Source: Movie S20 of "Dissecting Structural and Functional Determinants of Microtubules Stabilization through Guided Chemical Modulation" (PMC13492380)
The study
The authors make and test paclitaxel (PTX) derivatives that stabilise microtubules, measure what each drug does to the microtubule lattice, and ask how motor proteins and the neuronal protein Tau respond to the different lattices.

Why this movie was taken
It is one of a set comparing Tau on microtubules stabilised in different ways. This is a cell-free assay. Microtubules of porcine brain tubulin (2% biotin-labelled, not fluorescent) were assembled with GTP, stabilised with PTX only afterwards ("PTXpost"), and fixed to a coverslip. Purified Tau (441 isoform) tagged with mCherry was added; the caption gives 10 nM. The orange signal should be Tau-mCherry, imaged by TIRF microscopy. Single panel, 35 frames, about 7 s apart; printed clock 00:00:00 to 00:03:58, read as about 4 min. Scale bar 5 µm. The frames carry no drug or concentration label, so both rest on the caption and file order and are not certain.

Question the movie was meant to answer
Where does Tau bind along these microtubules, and does its distribution or brightness change over time?

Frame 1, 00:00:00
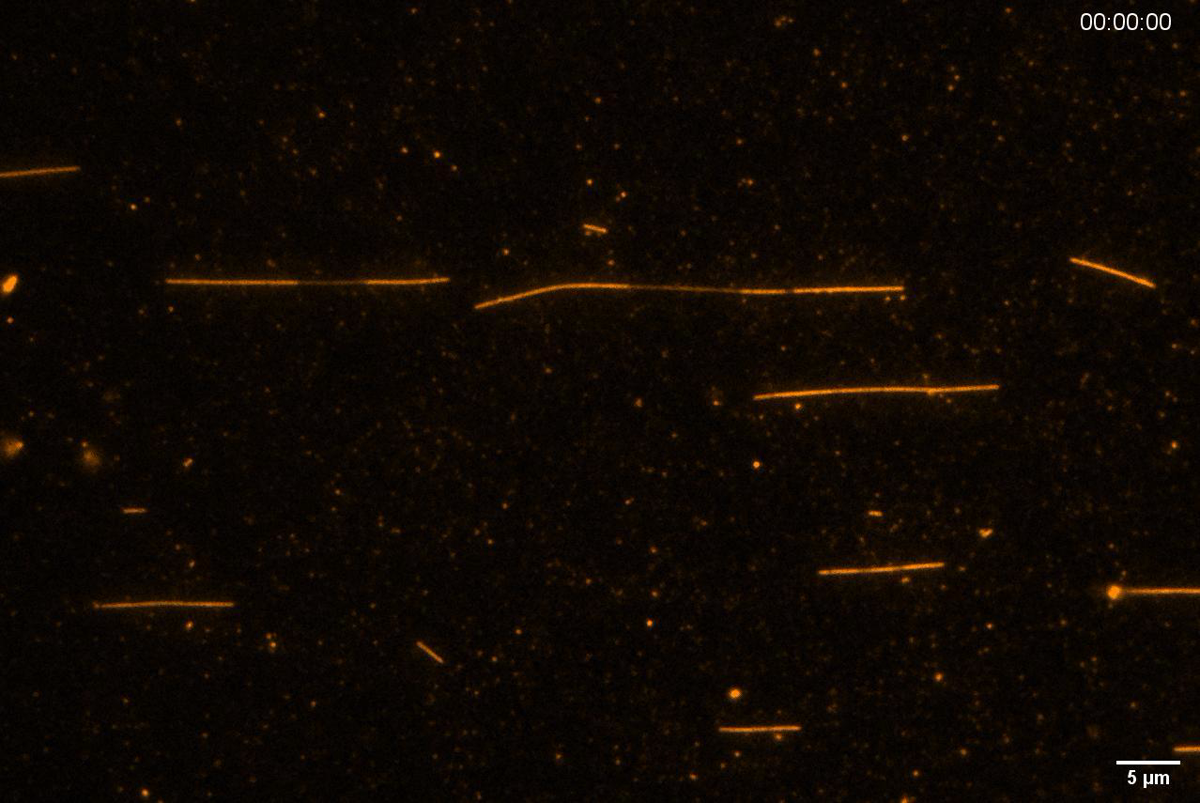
Tau is an intrinsically disordered neuronal protein whose repeat region binds along the outer surface of microtubules, bridging neighbouring tubulins. Here it meets porcine microtubules that polymerised with GTP and, if the caption applies, received paclitaxel only afterwards. The tubulin is unlabelled, so Tau-mCherry alone reveals the filaments, and a Tau-free stretch would be invisible. In other work, paclitaxel lengthens the tubulin spacing, whereas Tau can assemble cooperatively into dense, sharp-edged "envelopes" that locally compact the lattice. The experiment asks whether this lattice permits such patches, and whether they grow, shrink or stay put.

Tau is already bound when the clock starts, so its first arrival is not captured. Most short microtubules carry it fairly evenly from end to end. The two longest, roughly 22 and 34 µm, instead carry dense Tau at both ends and sparse Tau over an interior stretch, with abrupt steps between the two on the first. A second, very narrow gap interrupts the other filament. This resembles envelopes separated by sparsely bound lattice, although bundling or lattice differences could also alter brightness, and one frame cannot show cooperativity. The scattered puncta are probably Tau stuck to the glass, and the larger blobs aggregates.

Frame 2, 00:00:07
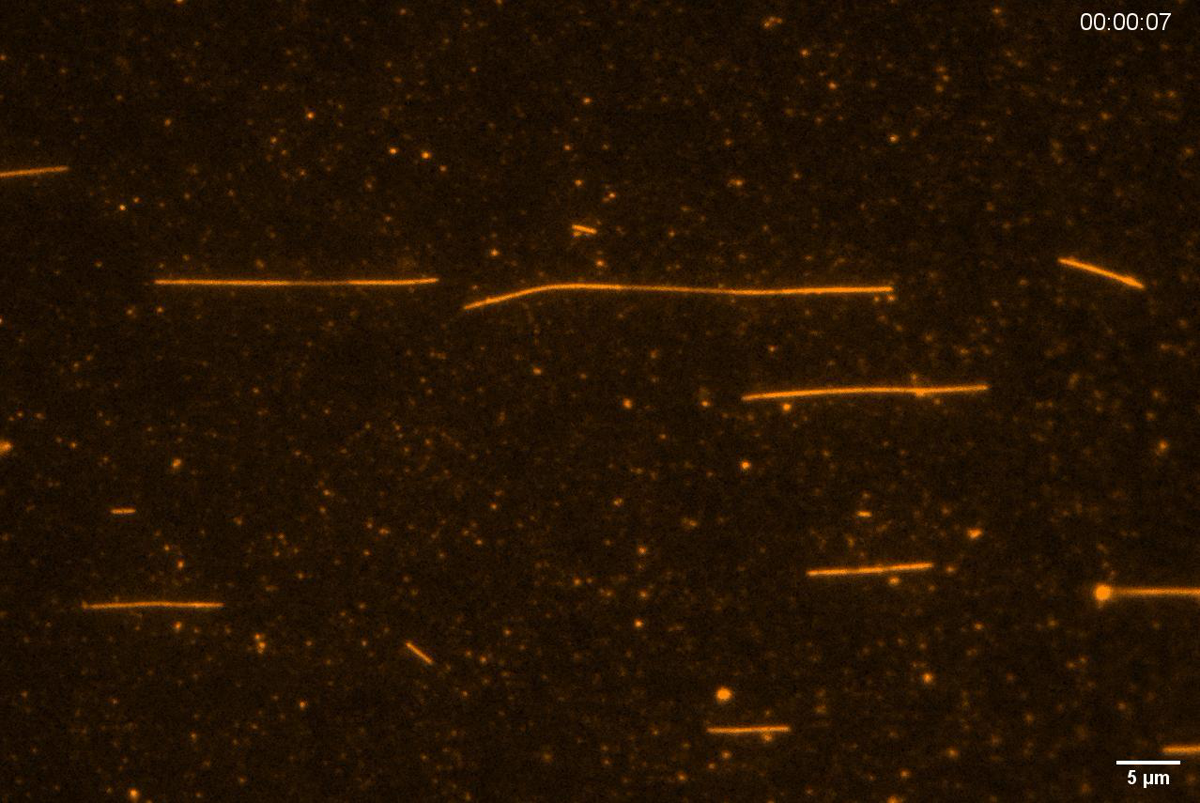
Over seven seconds, Tau loads the sparse stretches mainly from within, while the dense patches advance only slightly at their inner edges. On the 22 µm microtubule, Tau in the sparse interior rises from roughly a quarter to half of the density beside it. The stretch itself shortens only from about 5.5 to 5.2 µm, measured against the filament because the whole field has shifted, and both boundaries stay sharp. The 34 µm microtubule does the same: its roughly 9 µm sparse stretch doubles in relative density and loses about 0.2 µm, almost all at one edge. Its narrow gap fills to a shallow dip.

A rise across the whole interior is what sparse, independent binding predicts as more Tau arrives. The background triples and the glass-bound puncta brighten too, so free Tau is probably still building up near the surface, although focus or illumination could add to that. The slight edge advance fits cooperative recruitment next to bound Tau, but over one interval it is close to measurement error.

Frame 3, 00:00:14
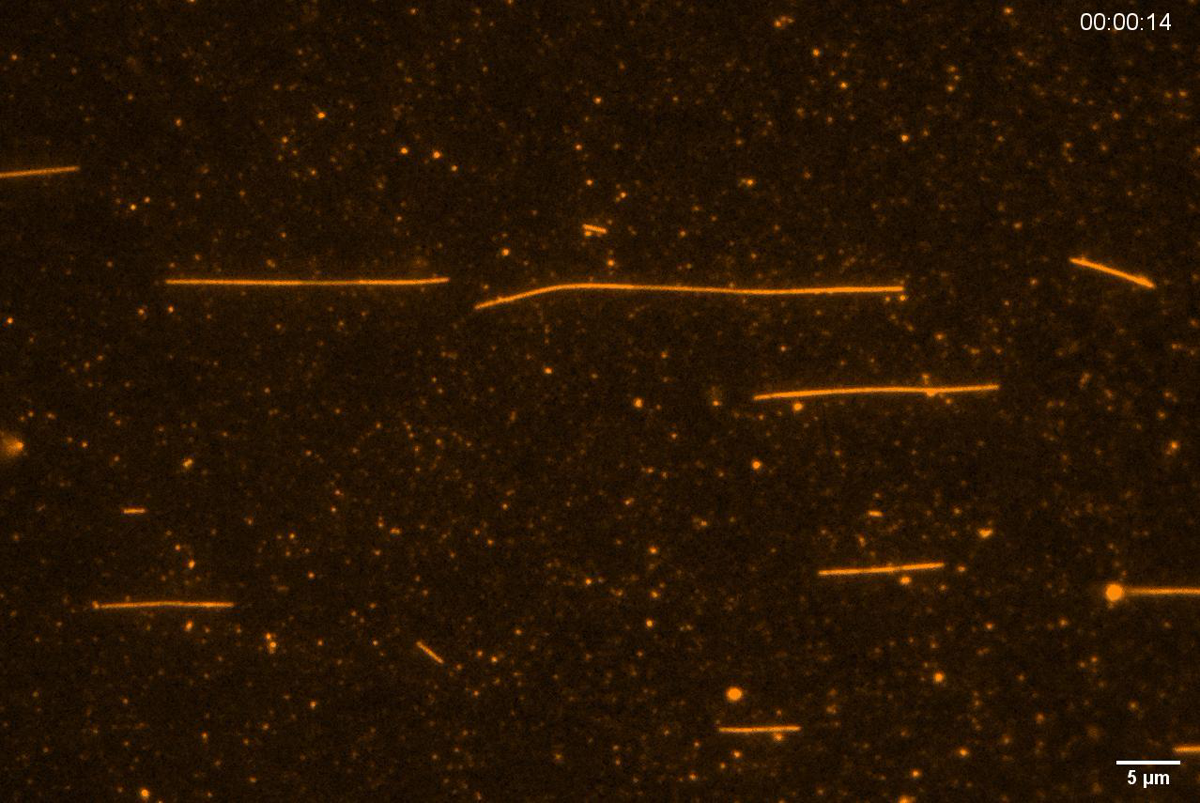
Tau keeps loading the sparse interiors, but the dense patches remain distinct from them and keep advancing at their edges. On the 22 µm microtubule, both boundaries can still be placed: the sparse stretch shortens from about 5.2 to 4.7 µm while Tau within it rises from half to about 60% of the neighbouring density. On the 34 µm microtubule, the sparse stretch still spans about 8.6 µm, filled to about two thirds of its flanks, and only a faint dip remains at the narrow gap.

Both microtubules keep their lengths, so the change lies in how much Tau they carry. Tau therefore seems to be in two states on the same filament, a sparse one that loads everywhere and a dense one that spreads from its own edges. Independent binding to a uniform lattice should even out the density without leaving steps; a built-in lattice difference could hold a step, but would not make it travel. Shorter microtubules, already covered end to end, show no clear redistribution. Puncta also brighten, so arriving Tau or sharper focus could account for part of the overall gain.

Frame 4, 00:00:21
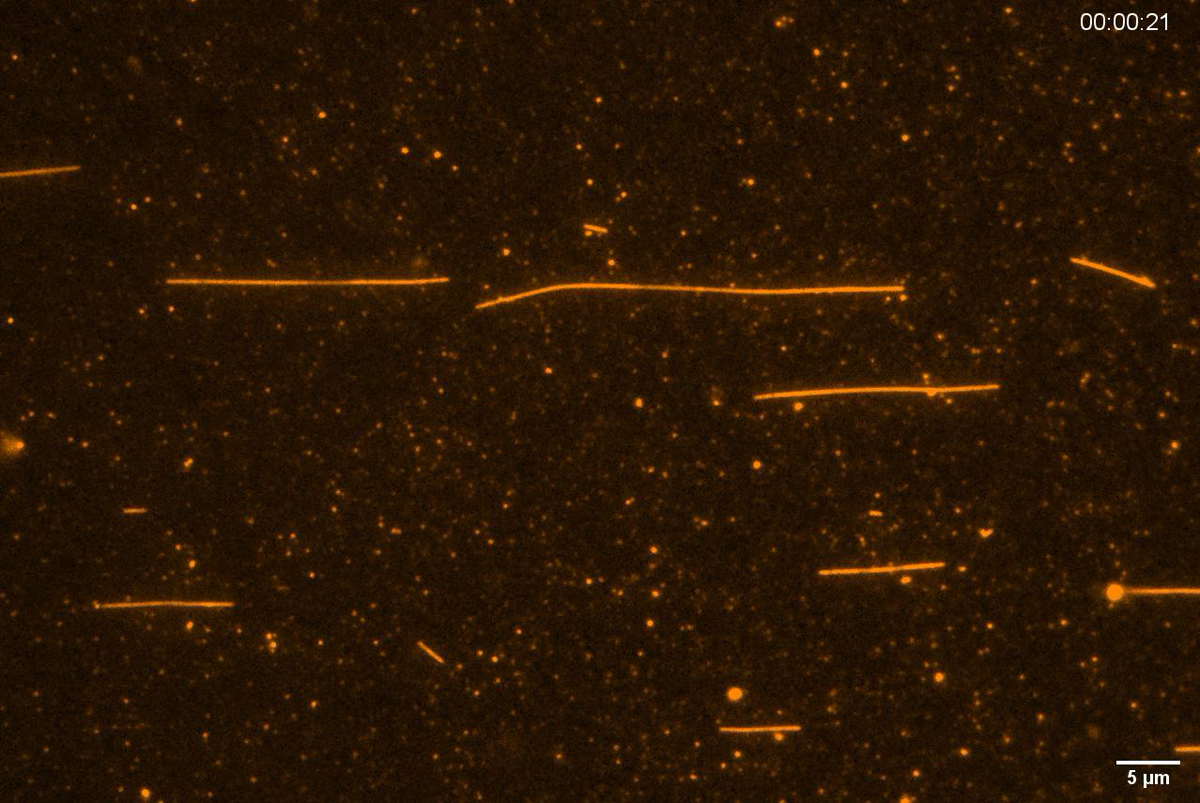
The dense Tau patches now advance clearly into the sparse interiors. On the 22 µm microtubule, the sparse stretch shortens from about 4.7 to 3.7 µm as both edges move inward, while Tau inside it stays near 60% of the dense level. Loading of the sparse state has therefore levelled off, yet the dense state keeps gaining ground. That is what cooperative growth at a patch edge predicts, and independent binding close to saturation would not produce it.

On the 34 µm microtubule, the edges also move inward, and a small denser spot appears inside the sparse stretch, splitting it into pieces of about 4.9 and 2.5 µm. It is probably a new patch starting away from the existing edges, though at well under a micrometre it could still be local fluctuation. The narrow gap is no longer detectable.

Steady edges do not mean immobile Tau: in other work, single Tau molecules stay only about six seconds within envelopes (PMC12036459), and this movie cannot show that turnover. Most bright puncta keep their places, supporting the idea that they are Tau stuck to the glass.

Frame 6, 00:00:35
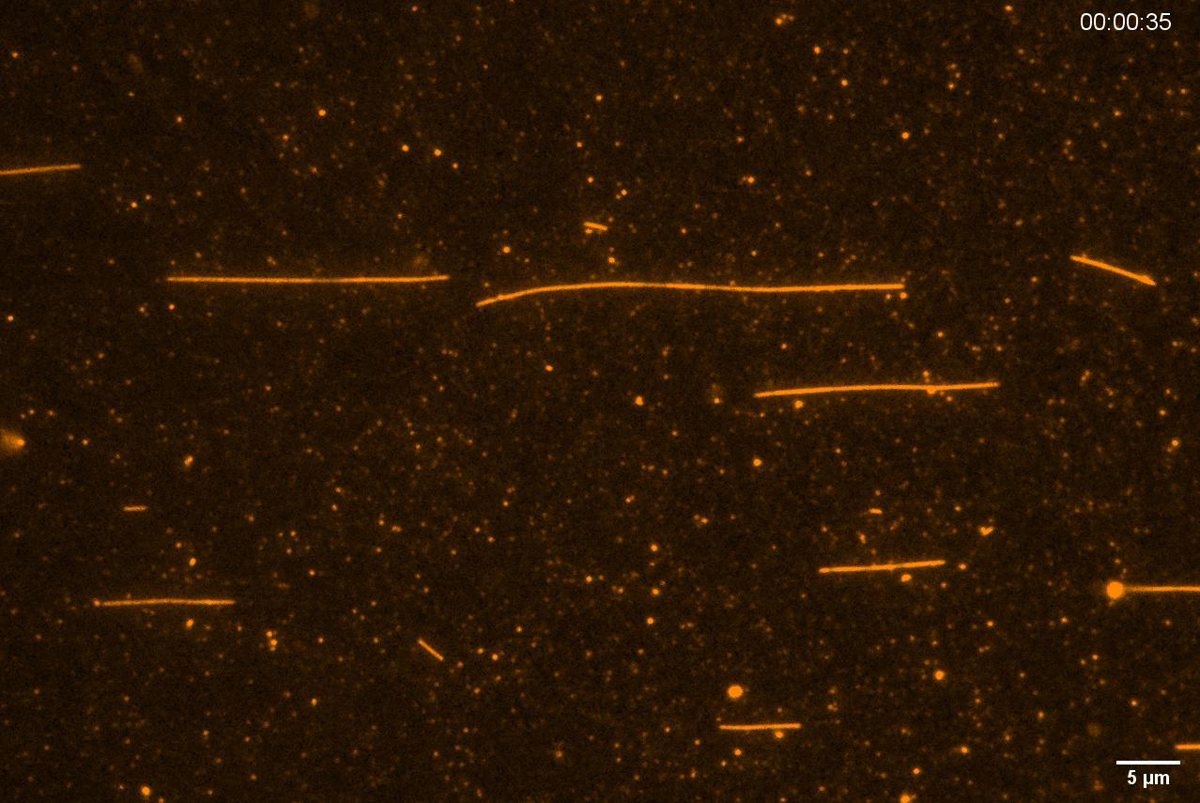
The new dense Tau patch on the 34 µm microtubule spreads through the sparse interior, confirming that patches can start away from existing edges. In 14 seconds it grows from a spot to nearly 3 µm, almost all of it in one direction: one edge runs about 2.4 µm while the other barely moves. The sparse piece ahead of it shrinks from about 4.9 to 2.1 µm and the piece behind it stays near 2.4 µm. Such lopsided growth could reflect microtubule polarity, or further patches starting ahead of the fast edge and merging with it. On the 22 µm microtubule, the sparse stretch shortens from about 3.7 to 2.5 µm with both edges moving in.

The same 34 µm filament also begins to straighten. Its tight bend, next to the closing sparse piece, flattens by about 0.2 µm, starting after 00:21. Biotinylated tubulin holds these microtubules at scattered points, so an attachment at the bend may have let go. Alternatively, the spreading Tau may compact the lattice and take up slack, as Tau does on paclitaxel-expanded lattices in other work (PMC13619133). The movement and the patch growth coincide, but the lattice itself is not visible.

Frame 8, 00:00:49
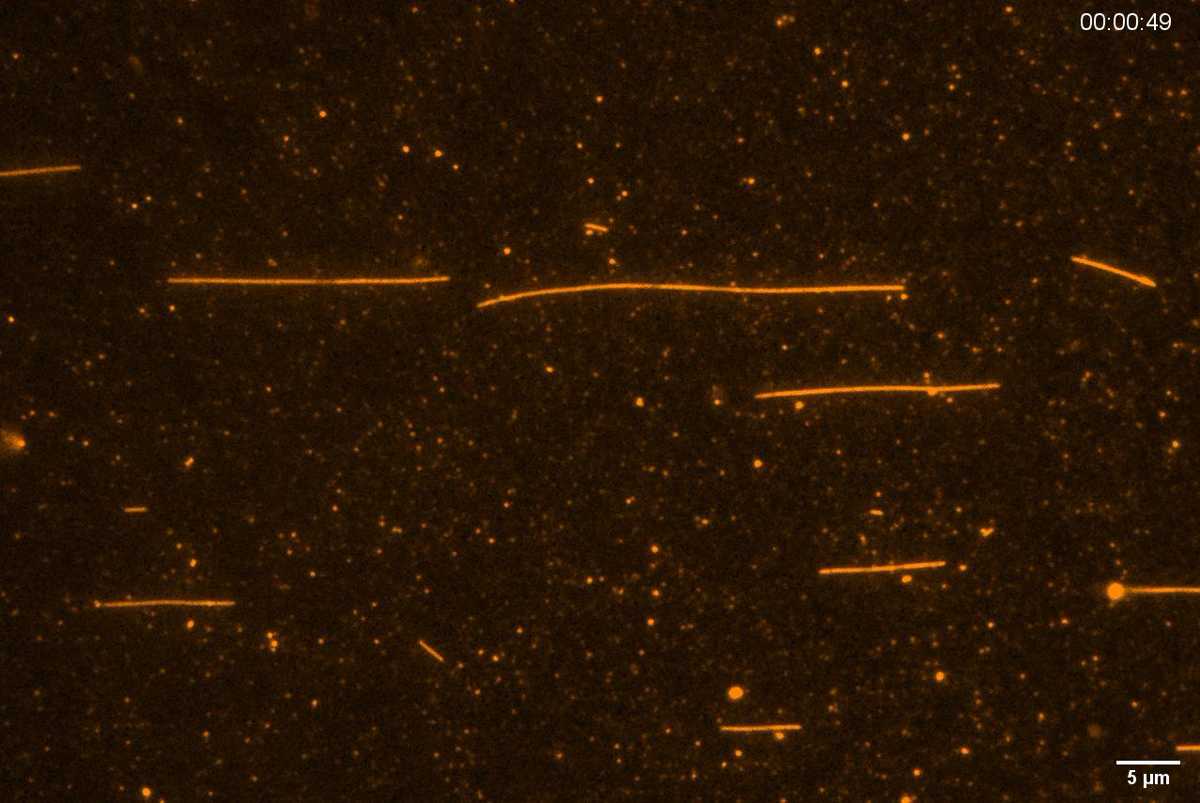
Dense Tau keeps replacing sparse Tau at the patch edges. On the 22 µm microtubule, the sparse stretch narrows from about 2.5 to 1.9 µm. On the 34 µm microtubule, the piece beside the bend narrows from about 2.1 to 0.9 µm, and the piece on the other side of the new patch from about 2.4 to 1.9 µm. Tau within the wider remaining pieces stays at about two thirds to three quarters of the dense level, so they close by moving boundaries and not by brightening throughout. No patch retreats.

The bend in the 34 µm filament goes on flattening, from about 0.2 to nearly 0.4 µm of total displacement, while the rest of the filament stays put. A single anchor letting go should let a stiff microtubule of this size relax within about a second, so gradual straightening over some 20 seconds needs either several attachments yielding in turn or something steadily taking up slack. Compaction of the lattice under the spreading dense Tau is a candidate, since the sparse piece beside the bend is closing at the same time, but one coincidence on one filament is weak evidence.

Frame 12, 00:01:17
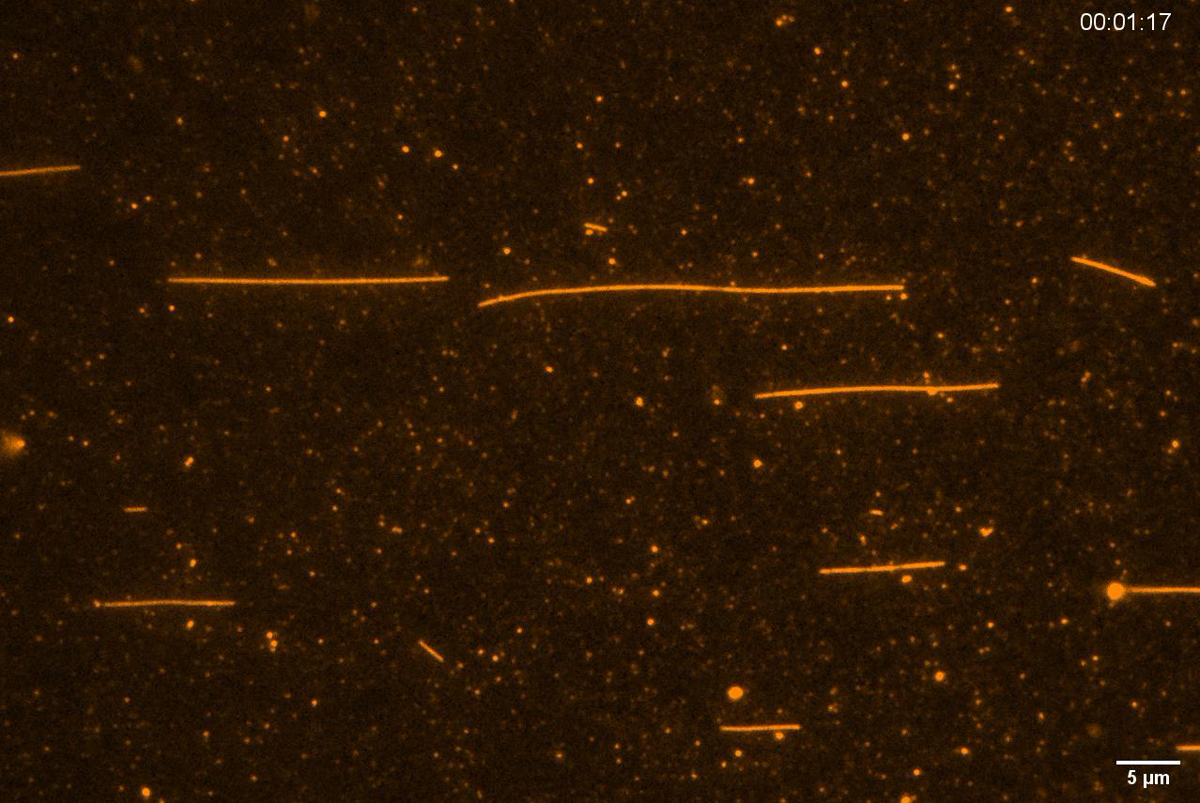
Two of the three remaining sparse stretches close as dense Tau patches meet. On the 34 µm microtubule, the piece beside the bend is gone by 00:56. On the 22 µm microtubule, the stretch is about 1.2 µm at 01:03, a trace at 01:10 and undetectable at 01:17, so that filament is now densely covered from end to end. The patches join without leaving a visible seam. The last sparse piece, on the 34 µm filament, narrows more slowly, from about 1.9 to 1.5 µm. Across the minute, the two edges on the 22 µm filament averaged about 25 and 40 nm per second.

The bend in the 34 µm microtubule finishes flattening at 00:56, at about 0.46 µm in all, and then holds its shape. It stops in the same frame that the sparse piece next to it closes. This fits slack being taken up while Tau spread over that stretch and then ending, although successive anchor releases could match by chance. Contour shortening of about 0.1 µm would be enough to flatten it, too little to confirm from the filament ends.

Tau on the filaments shows no obvious fading.

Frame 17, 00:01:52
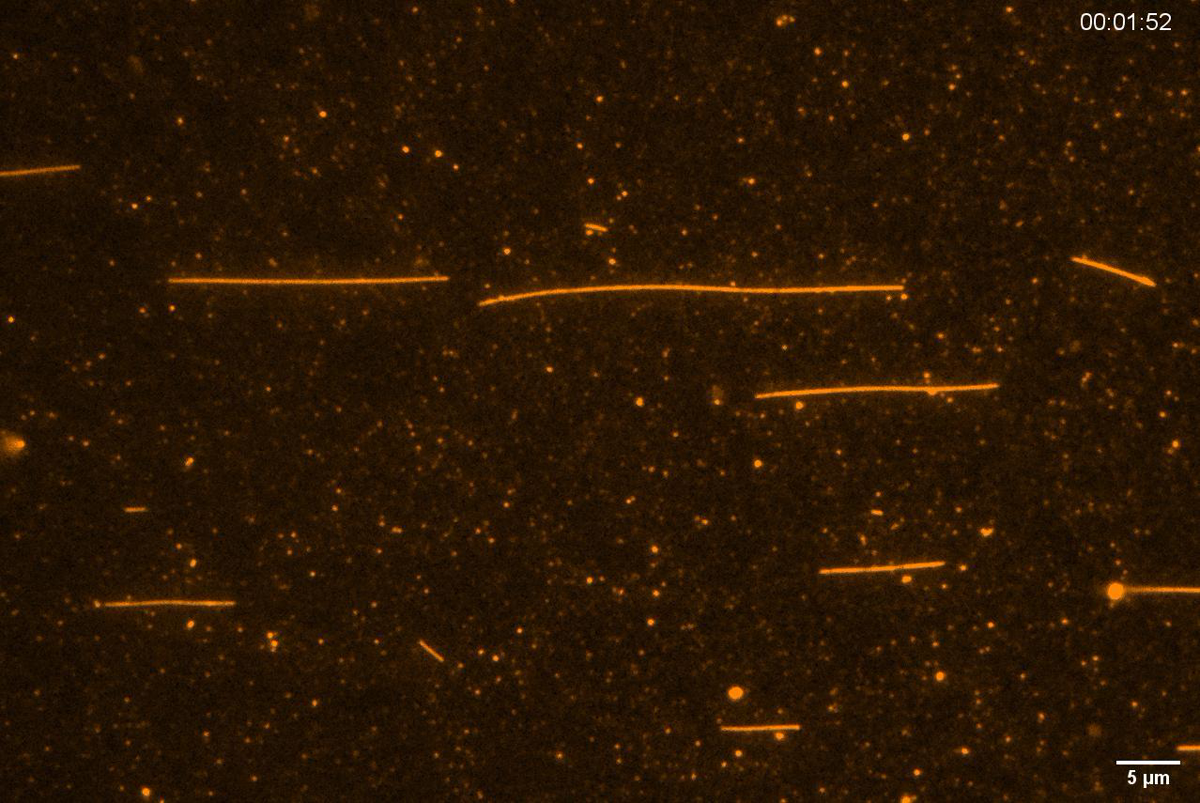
The last sparse stretch closes. On the 34 µm microtubule, it narrows from about 1.5 µm at 01:17 to less than 1 µm by 01:38 and is gone at 01:45, so dense Tau now covers both long microtubules from end to end. This piece outlasted its neighbour although it began smaller, so patch edges advance at different speeds on one filament; polarity or local lattice structure may set that. The shorter filaments keep their even coverage and lengths.

The 34 µm microtubule holds its gentle curve, with any further shift at its tip below about 0.1 µm. The straightening therefore did not continue while this second piece closed. That weakens compaction as its cause, unless anchors held this part of the filament without slack.

Near the field's edge, another filament lifts or swings slightly where it meets a large aggregate: at 01:38 its end moves sideways by about 0.2 µm and dims there. A loosely held end leaving the thin illuminated layer would look like this.

The lattice has thus let dense Tau spread over its whole visible length within about 1 minute 45 seconds.

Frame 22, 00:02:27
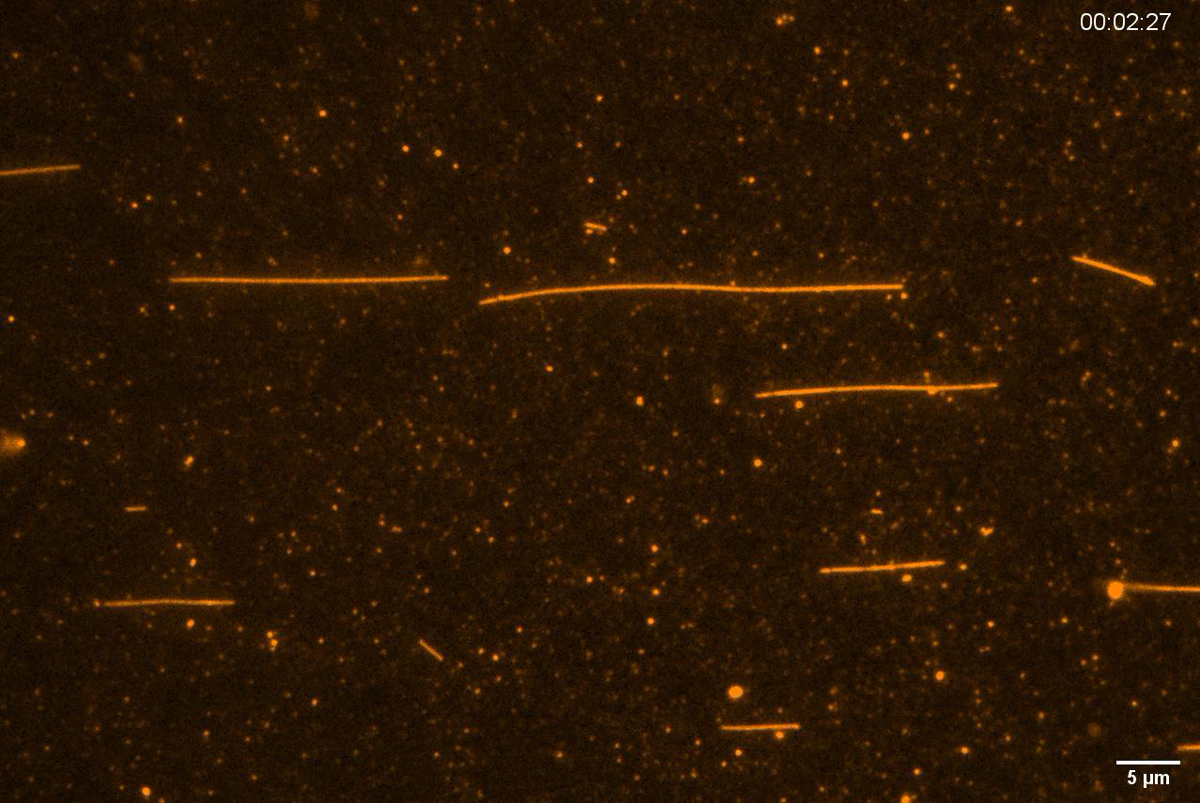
Dense Tau now holds along every visible microtubule, about 40 seconds after the last sparse stretch closed. No gap reopens on the two longest filaments, and no patch edge reappears. Lengths hold to about 0.1 µm, and the 34 µm microtubule keeps its gentle curve, as expected if its remaining anchors stay fixed.

The 22 µm microtubule dims by roughly 7%, and puncta on the glass fade by about 5% with it, while the 34 µm filament and the background hardly change. Tau leaving the lattice should dim filaments more than puncta, and patch retreat should leave sharp-edged gaps, neither of which appears. A small, gapless and uneven fade instead suggests local focus or illumination, or slight bleaching. Bleaching would mean that replacement of bleached Tau from solution is incomplete, so a steady signal is weak evidence for exchange.

